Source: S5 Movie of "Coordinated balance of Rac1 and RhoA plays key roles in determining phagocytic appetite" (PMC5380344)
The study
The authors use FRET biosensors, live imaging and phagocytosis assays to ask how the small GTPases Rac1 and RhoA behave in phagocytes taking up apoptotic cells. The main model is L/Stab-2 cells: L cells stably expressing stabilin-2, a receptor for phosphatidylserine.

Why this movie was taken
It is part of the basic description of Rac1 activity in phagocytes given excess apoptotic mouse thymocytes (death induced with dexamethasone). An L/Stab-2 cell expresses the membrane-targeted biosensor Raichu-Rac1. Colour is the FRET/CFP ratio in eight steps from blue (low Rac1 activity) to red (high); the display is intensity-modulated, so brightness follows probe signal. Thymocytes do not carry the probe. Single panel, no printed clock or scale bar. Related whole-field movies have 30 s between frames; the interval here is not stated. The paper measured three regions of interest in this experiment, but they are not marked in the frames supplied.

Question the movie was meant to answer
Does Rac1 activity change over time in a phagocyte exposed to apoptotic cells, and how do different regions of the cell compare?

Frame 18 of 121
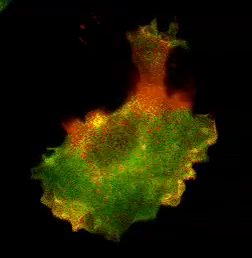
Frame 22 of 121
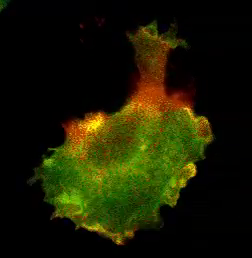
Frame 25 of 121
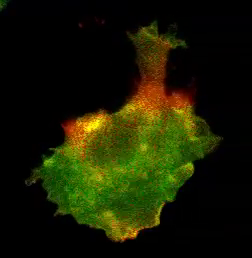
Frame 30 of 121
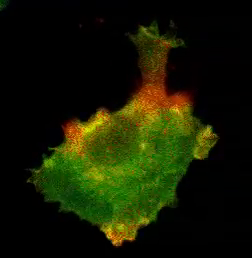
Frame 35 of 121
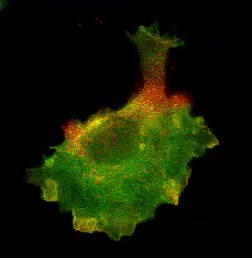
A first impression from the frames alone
Rac1 activation follows membrane advance instead of leading it. Seen: thin membrane repeatedly appears at low ratio, gains a narrow Rac1-active rim, and only then fills into an active band or patch, often when advance has nearly stopped (squared lobe by 18, tip side 21-25, fan below neck 25-30, veil 73-79, sheet 114-121). The order recurs at several separate sites in one cell. Known: Rac1 lagging edge velocity has been reported in other fibroblasts, so the lag itself is not new, but it is unexplored in a stabilin-2 phagocyte. Inference: Rac1 may consolidate, fold or end protrusions, with another actin driver starting them. The weak point is that thin new membrane gives few photons, so its ratio is least reliable.

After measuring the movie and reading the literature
Rac1 peaks after the edge's fastest advance
In one phagocyte exposed to dying cells, the switch protein Rac1 reached its peak about a minute after the cell edge moved outward fastest in 134 of 149 advances, as already described in other moving cells.

What failed comes first. The reader wrote that new membrane appears at low ratio and fills with Rac1 activity when advance has nearly stopped. New membrane does not start low: at equal brightness, newly covered pixels are already above stable margin. Nor does the ratio generally peak after the edge stops: 73 of 149 events peak later than maximal edge position, 21 together and 55 earlier. Raw channels, a binding-dead probe, faster frames and Rac1 perturbation, all needed for the causal idea, are not available.

What stands is narrower. In this one cell the ratio peaks after the fastest advance in 134 of 149 events, and 35 of 36 margin windows have a positive lag. Mean velocity-ratio correlation is about zero at lag 0 and 0.52-0.53 at three frames, against a null of 0.21. It is the same in each third of the movie, and weaker (0.32-0.39) after removing brightness. A synthetic lead is recovered as a lead. Figure 2D's axis implies 30 s per frame, so the lag is about 75-90 s.

Put simply, Rac1 level moves with edge position and its rate of rise with edge velocity. Averaged over 119 advances, the outermost rim rises about a quarter of a frame behind the edge, and deeper bands follow over one to two frames. Thus who starts first is unresolved. Of four sites checked singly, two show the full sequence, the tip only a small rim delay, and the frame-18 lobe little.

Repeatability is limited. S1 shows late ratio half-rises in its outer bands, but weak correlation, no usable timing deeper, and a slight ratio dip with a brightness drop at advance. S2 does not repeat it clearly. RhoA margins barely move, and S3 gives a small above-null peak at another lag, so specificity is not shown. Brightness changes probably add to the amplitude.

The source paper shows this cell as ROI kymographs and traces in Figure 2D-E, and says Rac1 fluctuates with membrane movement, without measuring edge motion or order. The relation is already published: in HT1080 cells protrusion precedes Rac1 activation by 30-60 s with a differentiator-like response (PMC4669460), and PMC10297213 models it. An A431 study finds no significant delay (PMC10724141).

I read this as a known behaviour of fibroblast-type margins, seen in a new setting in one cell with a partial second example. L cells being fibroblasts is established knowledge. The claim that Rac1 ends or consolidates protrusions that another driver starts is untested.

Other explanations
1. Brightness, folding or thickness artefact. For: brightness also peaks at +3 (r 0.33-0.38); stable-margin ratio rises with brightness (0.573 to 0.747); r falls after regression; in S1 brightness dips and recovers with the ratio; a RhoA probe in S3 also gives a small above-null correlation, though with another lag. Against: lag survives regression; new pixels exceed stable margin at equal brightness. It probably sets part of the amplitude; as the whole explanation about 0.2.

2. Few photons make new membrane falsely low. Against in the main movie: the dimmest new pixels are high (0.619 versus 0.573), and deeper, brighter bands lag more. The small S1 dip could be this. About 0.05.

3. CFP and FRET taken in sequence. Predicts a lag-0 edge effect; observed mean r at lag 0 is about 0 and the signal lasts about 8 frames and 16 px deep. It may add to the age-0 elevation. About 0.03 as cause of the lag.

4. First reader: another driver starts protrusion and Rac1 consolidates, folds or ends it. Allowed by the late peak, but onset order is unresolved, and in HT1080 optogenetic Rac1 promotes protrusion (PMC8942371). Untested here; about 0.15, overlapping with the main explanation.

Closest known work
PMC4669460 (Yamao 2015, opened) is the nearest: HT1080, Rac1 in 10 cells and Cdc42 in 11; protrusion precedes activation by 30-60 s, differentiator response, lateral propagation. Same: sign, approximate size, derivative relation. Left as new: only the cell type and setting (stabilin-2 L cell with apoptotic thymocytes), in one cell plus a partial repeat.
PMC10297213 (2023, opened): reviews velocity peaking before Rac1/Cdc42 and models velocity as set by activation rate; MDA-MB-231 and MEF.
PMC8942371 (Hu 2022, opened): HT1080; Rac1 nadir at maximal protrusion velocity, Rac1 elevation before protrusions, optogenetic tests. Broad phase similar; causally further.
PMC10724141 (2023, opened): A431; Rac coupled to protrusion without significant delay; differs, and uses a translocation probe.
PMC4766498 (Martin 2016, opened, only opening passages read): Rac1 during fibroblast protrusion and retraction.
PMC7380942 (abstract only): propagating Rac1/RhoA waves.

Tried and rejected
Ratio peaking only after the edge stops: rejected as a rule, 73 of 149 later than maximal position, 21 equal, 55 earlier. Photon-poor membrane giving a low first ratio: rejected in the main movie. Threshold dependence: rejected. Early global rise as cause: rejected, same lag in each third. Method bias toward lags: rejected by synthetic lead. Lateral wave as headline: near null, fades in second half. RhoA movies as clean negatives: rejected, margins hardly move and S3 has a small above-null peak at -1. S1-S3 repeat each acquisition about 8 times; deduplication left 126 frames rather than about 121, so their timings carry small errors. Correction to my first draft: window lags span +2 to +6, not +2 to +5.

